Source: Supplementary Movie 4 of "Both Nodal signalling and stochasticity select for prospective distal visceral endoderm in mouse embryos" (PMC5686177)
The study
The authors ask how the cells that will form the distal visceral endoderm, a tissue that sets up the anterior–posterior axis, are chosen in mouse embryos around implantation. They use fluorescent reporter genes, live imaging, mutants, mRNA injection and laser ablation of cells.

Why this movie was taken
To follow two related genes, Lefty1 and Lefty2, together in a living embryo. An embryo recovered at embryonic day 3.2, carrying two BAC transgenes and with no drug treatment stated, was cultured and filmed by confocal microscopy. Green is Lefty1(mVenus), reporting Lefty1 expression; magenta is Lefty2(mTomato), reporting Lefty2 expression. Top left: bright-field, with parts of neighbouring embryos visible; top right: green; bottom left: magenta; bottom right: both colours together. The movie is described as a z-stack (optical sections 3 µm apart). Frames are 15 min apart; the printed clock (h:min) runs from 00:00 to 16:15. No scale bar is given.

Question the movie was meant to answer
When and where does each reporter appear in the embryo, and how do the two signals relate to each other?

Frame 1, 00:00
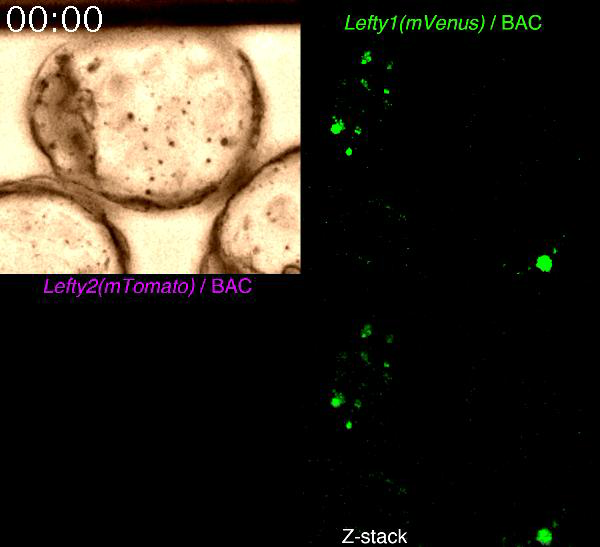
The mouse blastocyst has an outer epithelium, the trophectoderm, which pumps fluid into the blastocoel, and an inner cell mass (ICM) attached to one side of its wall. As the cavity expands before implantation, the ICM sorts into epiblast and primitive endoderm [PMC6912163], and the primitive endoderm later gives rise to visceral endoderm, including the distal visceral endoderm. Lefty1 and Lefty2 encode secreted inhibitors of Nodal. In zebrafish, Nodal signalling itself switches on Lefty [PMC5720593], so Lefty expression can mark cells that respond to Nodal while also damping the signal. Earlier work found Lefty1 already on in part of the ICM of preimplantation blastocysts [PMC4216468]. Here, two reporters test whether the genes come on in the same cells at the same time.

The embryo is already a well-expanded blastocyst: thin trophectoderm encloses a large cavity, and the ICM is flattened against one end. Lefty1(mVenus) signal is confined to about eight small spots at the ICM end, the strongest near its outer edge, and a neighbouring embryo has one bright spot. Lefty2(mTomato) is undetectable. Lefty1 may therefore precede Lefty2, but the spots are solid and smaller than a cell. In another embryo of this study the same Lefty1 reporter outlines its cells around a dark interior, so autofluorescent granules or debris are at least as likely here.

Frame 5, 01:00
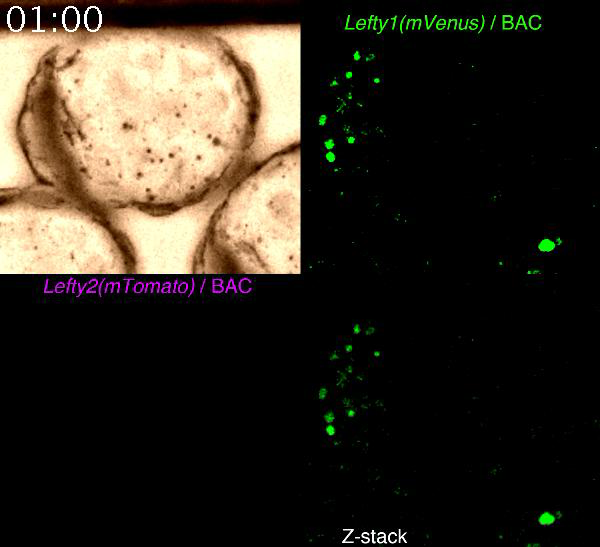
The ICM and its overlying trophectoderm shift within the hour, and the Lefty1(mVenus) signal at the ICM end rises by about a third, but as more compact spots, not as labelled cells. In bright-field the ICM goes from a broad mass to a narrower, slanted band along the wall. Its cells may be spreading beneath the polar trophectoderm, but the embryo also drifts and may have rolled, which would present the ICM at a new angle.

The spots increase from about eight to twelve. The strong cluster near the outer edge gives way to a short row of compact spots there, on the side away from the blastocoel, so the signal is not concentrated in the cavity-facing layer where primitive endoderm normally settles. Rolling could bring spots into view without any new transcription. If the blastocyst is about 100 µm across, most are only a few micrometres wide, smaller than a whole ICM cell, so granules or debris remain possible sources.

Lefty2(mTomato) is still undetectable, leaving the apparent Lefty1-first order unchanged but unproven.

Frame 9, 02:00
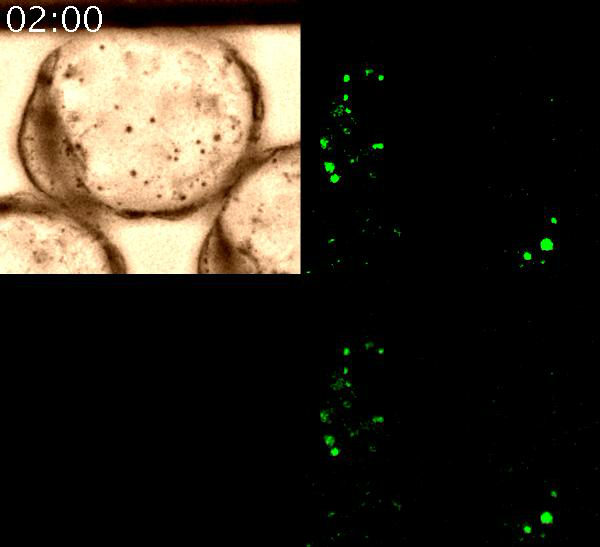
Lefty1 expression shows no clear advance over this hour, because the same Lefty1(mVenus) spots persist and mostly travel together. The pair at the outer edge of the ICM keeps its spacing while sliding along the wall, and the shift exceeds that of the blastocyst outline, so the embryo is probably rolling slowly. That would also explain why the ICM now looks broader and less slanted, without its cells having spread.

One small spot at the cavity-facing side of the ICM brightens. It and some spots at the end of the ICM lie close to dark granules in bright-field, and the outer pair lies close to the trophectoderm, which strengthens the case that some are autofluorescent granules or dying-cell debris. Their persistence rules out noise but does not prove transcription.

The neighbouring embryo's extra spots largely shift from faint positions nearby or at the field edge, so they need not be newly expressing cells. Lefty2(mTomato) remains undetectable.

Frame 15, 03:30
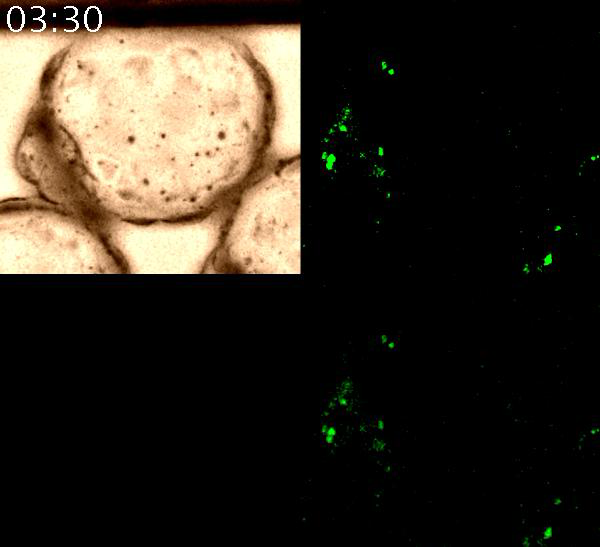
The ICM and its overlying polar trophectoderm appear to change shape while Lefty expression does not clearly advance. From about 02:45 the ICM end bulges outward, and by 03:30 it forms a compact mound with a notch where it meets the mural wall. The blastocoel stays expanded, so this is not a collapse. Granules in the blastocyst wall largely keep their arrangement after 02:15, so rolling of the whole embryo probably explains less of this change than of the earlier ones. ICM cells may be rounding up together, or cavity pressure may be pushing the mound outward, but a modest tilt remains possible.

Lefty1(mVenus) still marks the ICM end in patches. The outer pair merges into one cluster, fine speckle gathers nearby, and some isolated spots fade, so signal is redistributed without a clear gain. The neighbour's large round spot shrinks and becomes irregular, which fits debris breaking up or a source leaving focus better than rising transcription. Lefty2(mTomato) remains undetectable.

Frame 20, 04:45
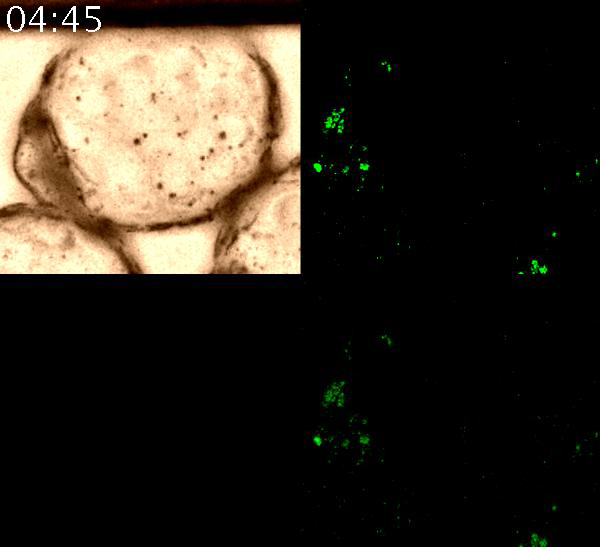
Lefty1 expression may now be rising in one ICM cell, the first change here that looks more like a cell than a granule. The fine speckle at the upper end of the ICM, near the notch with the mural wall, draws together at 04:15 into specks around a small dark gap, and by 04:45 it is a dense, brighter patch. On the assumed 100 µm blastocyst it spans roughly 10 µm, about one cell. In another embryo of this study the same reporter first appears as faint specks and then outlines its cell, so a weakly expressing cell could look like this. A cluster of autofluorescent vesicles or a dying cell could too, and the patch must persist to count as expression.

The gain is local: total signal at the ICM end had fallen by about a quarter from 03:30 to 04:15, the outer cluster shrinks to one compact spot, and a few spots remain near the cavity-facing side. The neighbour's bright source breaks into fragments, so graininess alone does not identify a living expressing cell.

The ICM mound persists and the blastocoel stays expanded, so the bulge was not transient. Lefty2(mTomato) remains undetectable.

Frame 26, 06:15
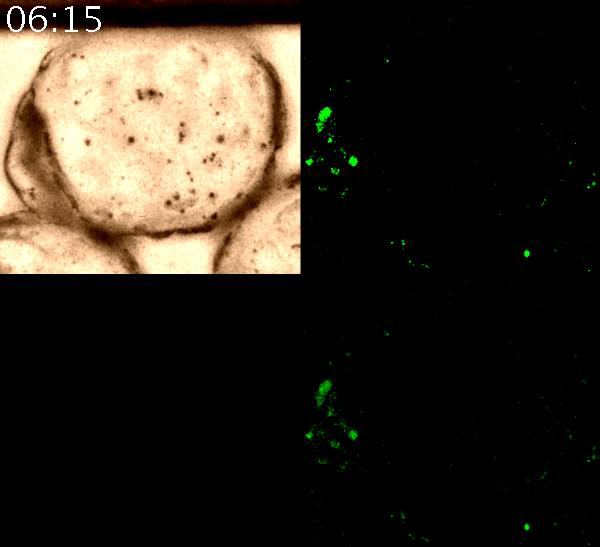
The Lefty1(mVenus) patch near the upper notch persists for 90 minutes but condenses into a solid body, so it is long-lived without looking more like a healthy expressing cell. It dimmed and spread out around 05:00, drew together by 05:30, then brightened into an elongated body by 06:15, roughly 5 by 10 µm on the assumed scale. This reporter outlines living cells elsewhere in the study, so a solid body fits a shrinking or dying cell, perhaps one that had expressed Lefty1, at least as well as a cell squeezed into the tapered ICM edge. A shift in focus could also concentrate signal.

A second spot strengthens near the cavity-facing side from 05:00, first grainy and then compact, while the outer spot shrinks.

The many dark granules in the blastocyst wall, including a clump that gathers during this interval, have no matching mVenus signal. That weakens the earlier suggestion that such granules are a general source of autofluorescence.

The blastocyst is about 5% wider and the ICM has become a thinner, steeper band, probably pressed by blastocoel expansion, though tilt may contribute. Lefty2(mTomato) remains undetectable.

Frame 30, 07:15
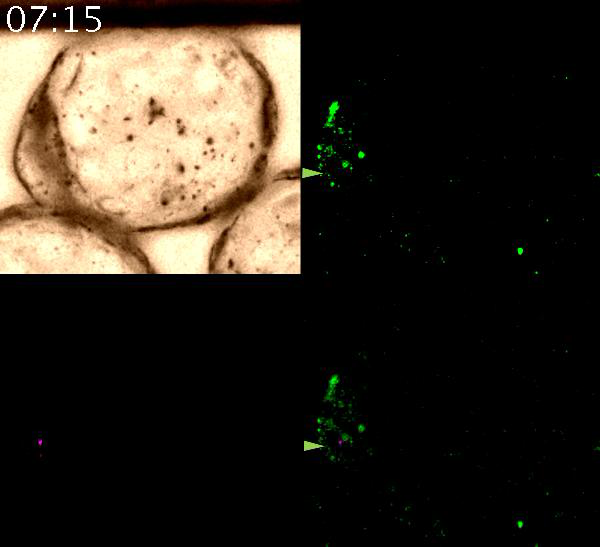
The blastocyst has partly contracted, and Lefty2 may be switching on inside the ICM. Between 06:45 and 07:15 its granules draw about 9% closer together and the lower wall pulls in, after hours of slow expansion. In cultured mouse blastocysts such collapses occur between phases of expansion [PMC12043133].

During this contraction Lefty2(mTomato) goes from a barely detectable trace at 07:00 to a distinct spot at 07:15, at nearly the same place in the half of the ICM away from the upper notch. Reappearing in place and brightening argue against random noise, but contraction could have moved it into view, and the spot is only about 2 µm wide on the assumed scale, so it must persist and take the shape of a cell before it counts as expression.

The spot lies beside a small Lefty1(mVenus) spot without clearly overlapping it. The brightest Lefty1 body, near the notch, is probably a different cell or debris and shows no Lefty2. Lefty1 otherwise becomes finer speckle across more of the ICM while the former outer and cavity-facing spots shrink. The authors' first Lefty1 arrowhead appears now and points to dim speckle near the Lefty2 spot, not to the notch body.

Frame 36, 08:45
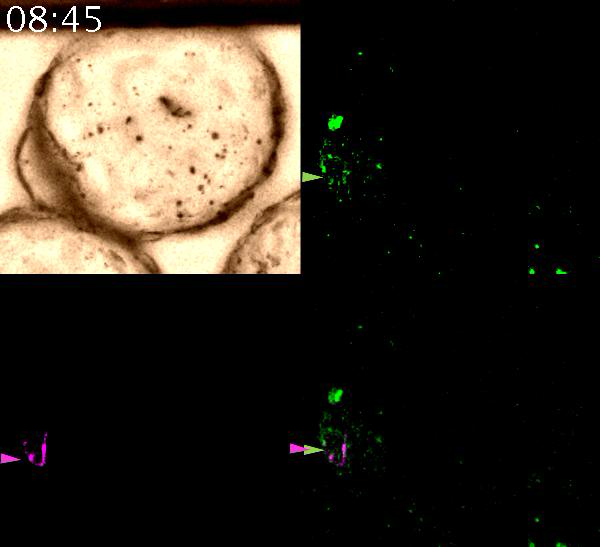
Lefty2 has now switched on in what looks like one ICM cell. After 07:15 the single Lefty2(mTomato) spot fades to faint traces, but from 07:45 curved edges appear around the same place. One side brightens by 08:15, and by 08:45 they form a bright U. At about 8 by 13 µm on the assumed scale, this is the size of a cell, and the dark interior suggests reporter at the plasma membrane, so an outline is stronger evidence of expression here than a solid spot.

Lefty1(mVenus) speckle lies around this outline, with short streaks partly coinciding with its brighter side by 08:45. The same cell probably expresses both genes, as the authors' adjacent arrowheads imply, although overlying neighbours could contribute. Those arrowheads mark Lefty1 from 07:15 and Lefty2 only from 08:00, but the faint Lefty2 spot at 07:15 makes a true lag uncertain, as does reporter sensitivity.

The notch body rounds up and becomes compact without Lefty2 and without an outline, which makes a dying cell or debris more plausible than a Lefty1-only cell.

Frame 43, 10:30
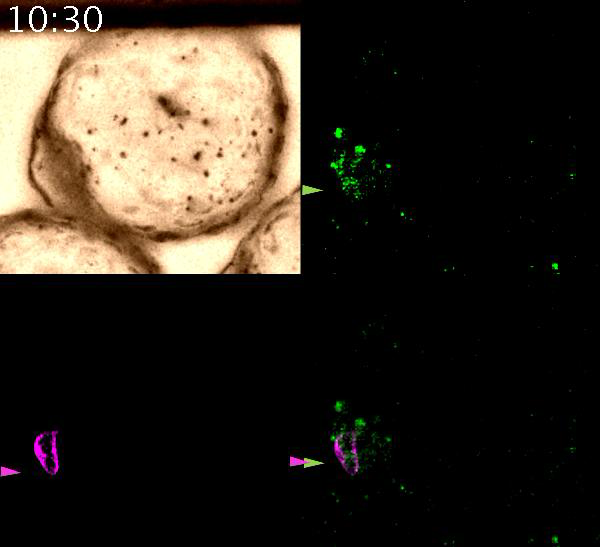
One ICM cell keeps accumulating Lefty2(mTomato), whose signal triples in this interval, and no clear second site appears. The U at 08:45 was brightest on its cavity-facing side. The opposite side strengthens mainly from 10:00, and by 10:30 the cell has a bright, closed, teardrop-shaped outline, about 10 by 17 µm on the assumed scale. This supports reporter at the cell membrane, although bridges across the dark interior could be a fold or the border of a second labelled cell.

Lefty1(mVenus) speckle within this outline rises about fourfold, partly because the outline itself grows, and some lies beyond its cavity-facing side. Co-expression in this cell is more likely, but nearby cells may add Lefty1 signal. The outline lies in the outer ICM, near the polar trophectoderm, which suits an epiblast-type cell better than settled primitive endoderm. Secreted Lefty might keep neighbours from responding to Nodal, but this movie does not test that.

The notch body splits, dims and shrinks without Lefty2, as the remains of a dying cell would.

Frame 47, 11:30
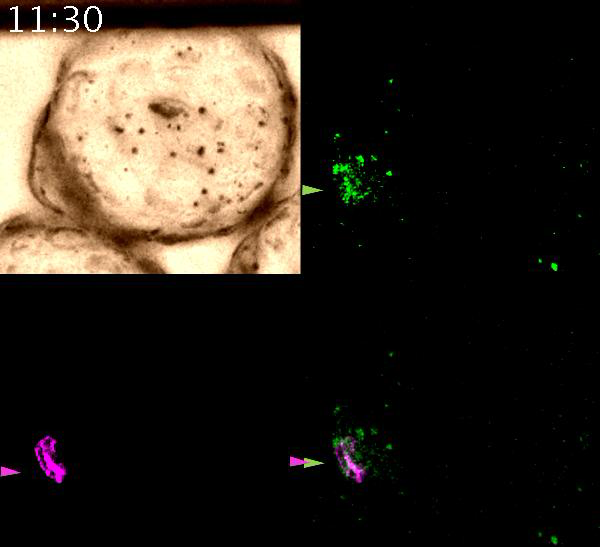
The Lefty2-positive ICM cell keeps its expression while Lefty1 rises mainly within its outline. From 10:30 to 11:30 Lefty1(mVenus) inside the outline increases by about three quarters, but the Lefty1 signal around it hardly changes, and Lefty2(mTomato) increases by about half. From 11:00 Lefty1 also overlaps the cavity-facing border. This strengthens the case for co-expression in this cell, although some Lefty1 still lies outside, so neighbours may contribute.

The closed Lefty2 teardrop is clearest at 11:00, with an open interior, which makes the earlier bridges more likely a fold than a second labelled cell. By 11:30 it is a slanted crescent, slightly longer (about 19 µm on the assumed scale) but little narrower, and its cavity-facing side has thickened into a bright strand. The blastocyst has widened by about 4% and the ICM band looks thinner, so blastocoel pressure may be stretching the cell along the wall, but tilt could bring more membrane into view and mimic this.

The compact bodies near the notch shrink further, fitting debris. Two Lefty2 specks near them at 10:45 vanish by 11:00, so no second Lefty2 cell is established.

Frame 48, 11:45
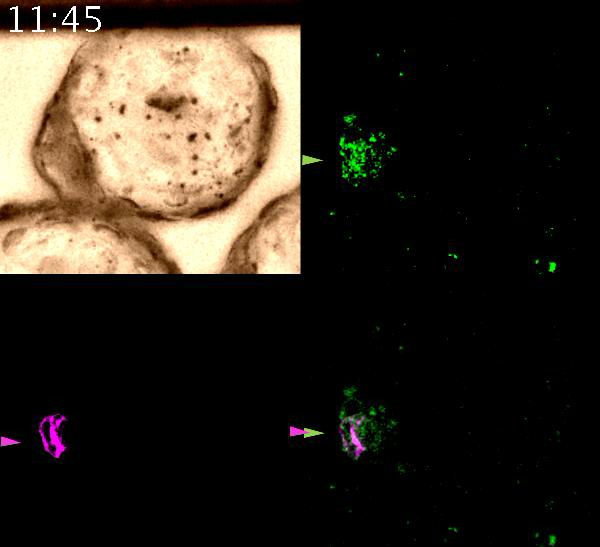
The blastocyst has partly contracted again, and the ICM, under less pressure, has become thicker and more compact. The blastocyst is about 8% narrower, its mural trophectoderm looks thicker, and granules across the wall lie about 14% closer together within 15 minutes, which rolling alone would not readily explain. This embryo also contracted around 07:00 and then slowly widened again, so it may refill once more as the trophectoderm pumps fluid.

The Lefty2-positive cell shortens as the ICM thickens: its Lefty2(mTomato) outline goes from about 19 to 16 µm in length on the assumed scale, becomes slightly wider and stands more upright. This supports blastocoel pressure having stretched it along the wall, although tilt could add to the change. Its cavity-facing border stays brightest, a short hook now points from its upper end toward the cavity, and no second Lefty2 cell appears.

Lefty1(mVenus) rises by about a quarter over this cell and by about a third around it, toward the cavity and upper notch. Lefty1 therefore probably includes Lefty2-negative neighbours, but so sudden a gain is more likely compaction stacking cells together than new transcription.

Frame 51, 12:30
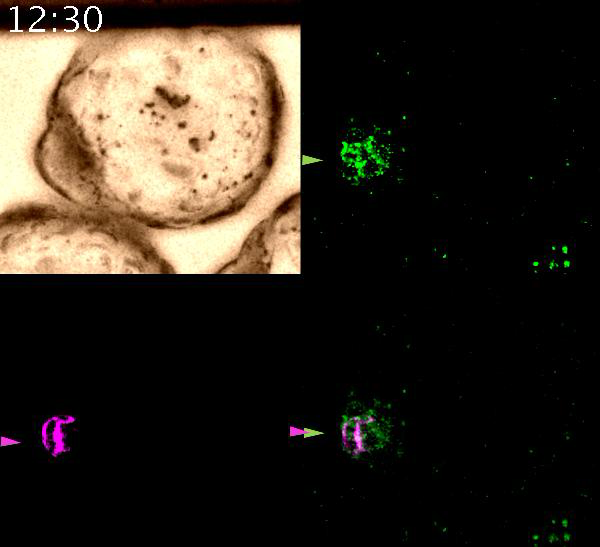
The Lefty2-positive ICM cell keeps its expression, and a neighbour on its cavity side may be showing Lefty1. The Lefty2(mTomato) outline stands upright by 12:15. Its short upper hook persists from 11:45, and at 12:30 it lengthens to about 5 µm on the assumed scale, so the bright inner strand now meets it like the stem of a T. This could be a process or fold from the same cell, or the top of a second, weakly labelled cell that shares the strand as its border. The extra length is seen in only one frame, so it must persist.

Lefty1(mVenus) coarsens into clumps along the Lefty2 outline and, from 12:15, into a patchy arc on the cavity side of the strand, with a darker gap about as wide as a cell between them. If this reporter lies at cell borders, as it appears to in another embryo of this study, the arc could outline an adjoining Lefty1-positive cell with little or no Lefty2. The notch debris fades.

The blastocyst does not contract further, and any refilling is slight; shifting granules suggest it is rolling again, which could also alter the outline.

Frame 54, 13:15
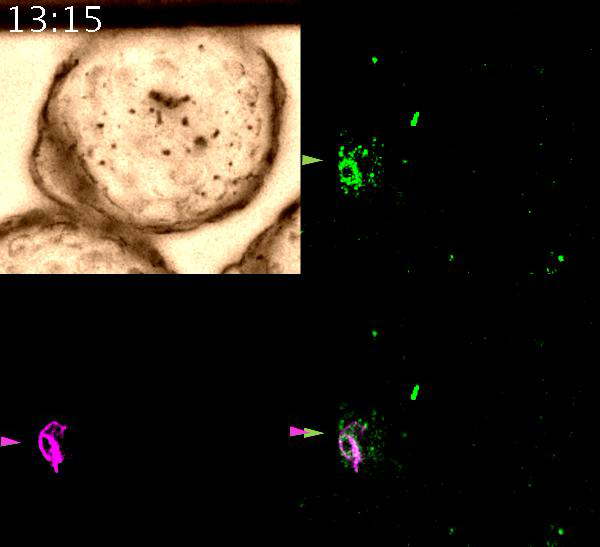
The Lefty2-positive ICM cell still expresses both genes, and their reporters now share one outline. From 12:45 the Lefty2(mTomato) border closes into an oval with a tail at its lower end, and by 13:15 Lefty1(mVenus) clumps form a ring along it around the same dark centre; about 70% of the Lefty2-positive area also carries Lefty1, against about 40% at 11:00. This is the strongest evidence yet for co-expression in one cell. A thin ring in both reporters fits label at the cell border. In another embryo of this study the same Lefty1 reporter outlines cells that a Nodal reporter fills, so the dark centre is better read as the cell's interior than as a nucleus alone.

The T's arm does not stay long: it curls into a small loop by 13:00, then becomes a fainter arch on the cavity side, leaving a process or weakly labelled neighbour possible.

Lefty1 outside this cell thins to scattered speckle, weakening the case for a wider group, though rolling may have shifted cells. The blastocyst widens slightly and the ICM flattens again, suggesting modest refilling. A rod-shaped mVenus body away from the ICM, seen only at 13:15, is probably debris.

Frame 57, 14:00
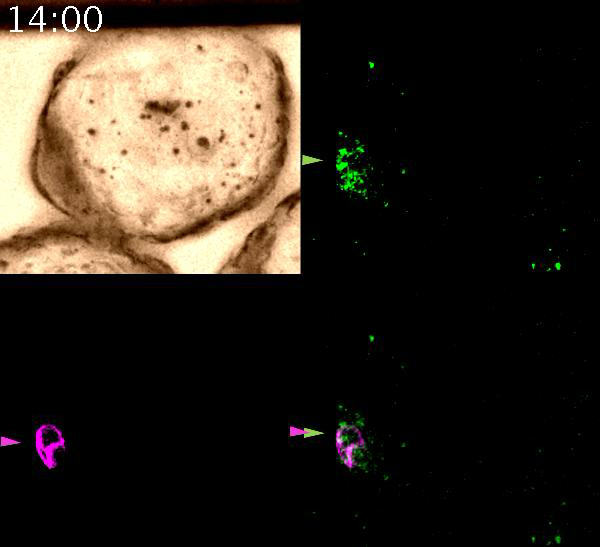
The Lefty2-positive ICM cell keeps its expression while its labelled border rearranges. The dark centre narrows almost shut by 13:30. Lefty2(mTomato) then forms a thick crescent, doubled in places, that opens toward the cavity at 13:45. By 14:00 a new loop encloses a larger gap on the cavity side, in the place of the earlier hook and arch, while a thin slit is left beside the bright strand where the old centre was. A cell turning or folding as the embryo rolls fits this. Alternatively, two labelled neighbours could share the strand, but the whole label is still only about 11 by 17 µm on the assumed scale, so one cell suffices.

Lefty1(mVenus) falls by about a quarter over this border and loses its neat ring but stays along it as coarse clumps, supporting continued co-expression. Lefty2 hardly changes, so a shift in depth may be hiding some Lefty1. Some Lefty1 still lies past the outline toward the upper notch and cavity, so Lefty1-only neighbours remain possible.

The ICM's notch with the mural wall smooths as the blastocyst widens slightly, probably under refilling pressure. The mVenus rod is gone by 13:30, so it was not an expressing cell.

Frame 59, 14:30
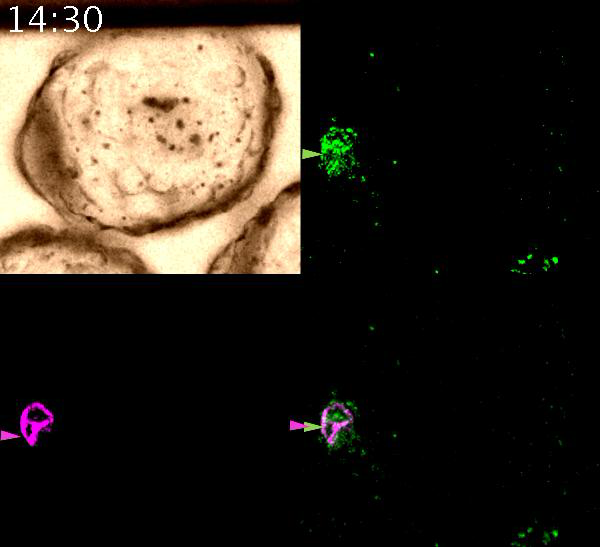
The blastocyst wall has slackened briefly, and the Lefty2-positive site now looks more like two adjoining compartments than a single ring. By 14:30 the wall granules lie about 6% closer together than at 14:15, the ICM looks thicker and the mural trophectoderm heavier, while rounded contours appear along the wall. Total width barely changes, so this is a smaller event than the contraction at 11:45, and tilt may contribute.

The Lefty2(mTomato) loop seen at 14:00 persists through 14:15. By 14:30 the slit beneath it has widened into a smaller gap, with the bright strand as the shared wall. Two ICM cells pressed together, perhaps sisters, would look like this, but I saw no division, and a deep fold in one cell remains possible because the whole label measures only about 13 by 17 µm on the assumed scale.

Lefty1(mVenus) rises by about 40% over this site within 15 minutes, filling the upper compartment with speckle, while Lefty2 hardly changes. This supports co-expression, but so sudden a gain, as at 11:45, is more likely cell stacking or tilt than new transcription. The neighbour gains several Lefty1 spots without Lefty2; some may simply have entered view.

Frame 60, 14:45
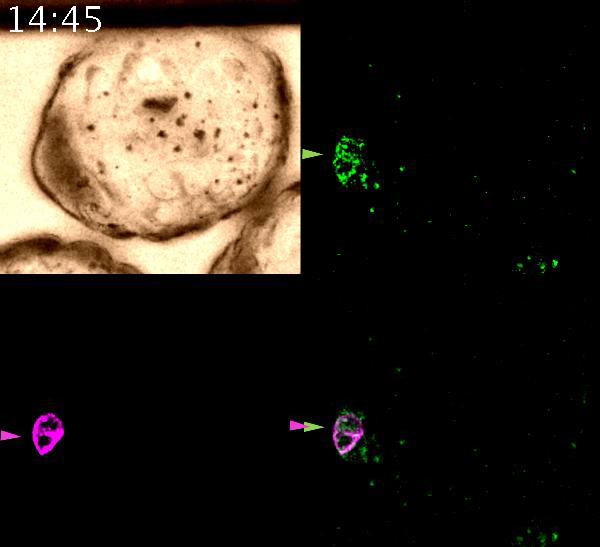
The Lefty2-positive site now reads more clearly as two adjoining compartments, so two labelled ICM cells have become more likely. The slit below the bright strand has rounded into a second gap, and Lefty2(mTomato) closes around both with a complete wall between them, while the whole label stays about 12 by 16 µm on the assumed scale. Both compartments have precursors, the upper one in the loop of 14:00 and the lower one probably in the slit left by the older gap, so this need not be a new division. No mitotic figure or separation was visible, and a fold in one cell remains possible.

Lefty1(mVenus) over the site falls by about a third, back to its 14:15 level, and opens from dense speckle into a network that spares much of the lower gap but enters the upper one. This supports co-expression across the site and confirms that the surge at 14:30 was transient. Spots beyond the outline toward the cavity still suggest Lefty1-only neighbours.

The wall granules spread apart again by about 8% and the wall looks thinner, so the blastocyst has recovered from its brief slackening.

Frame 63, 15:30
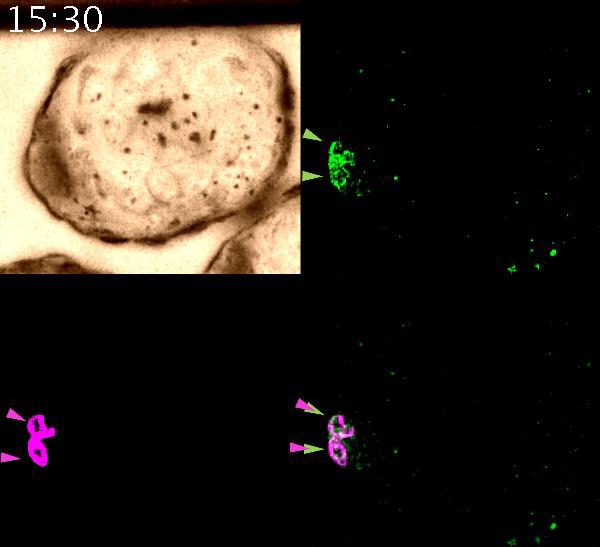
The cell expressing both Lefty genes has probably just divided, passing both reporters to two daughters. The wall I read as a border between two cells at 14:45 fades at 15:00 and is gone by 15:15, when Lefty2(mTomato) encloses one compact compartment. That wall was therefore probably a fold or internal boundary, and a sister pair was then premature. By 15:30 two smaller rings meet at a narrow waist, and the label lengthens from roughly 15 to 20 µm on the assumed scale. Such a rapid change suits cytokinesis, and the authors now mark two sites in each channel. Without labelled chromatin, two cells already present at 14:45, overlapping at 15:15 and then sliding apart, remain possible.

Lefty1(mVenus) follows both rings, supporting co-expression in each. Both reporters gain about 40% together at 15:30, which suggests more labelled membrane in view, not fresh activation of either gene. Inheritance would explain two labelled cells, so Lefty2 need not have spread to a neighbour. Sparse Lefty1 speckle persists toward the cavity, while the upper ring's Lefty2-positive side projection could be a process.

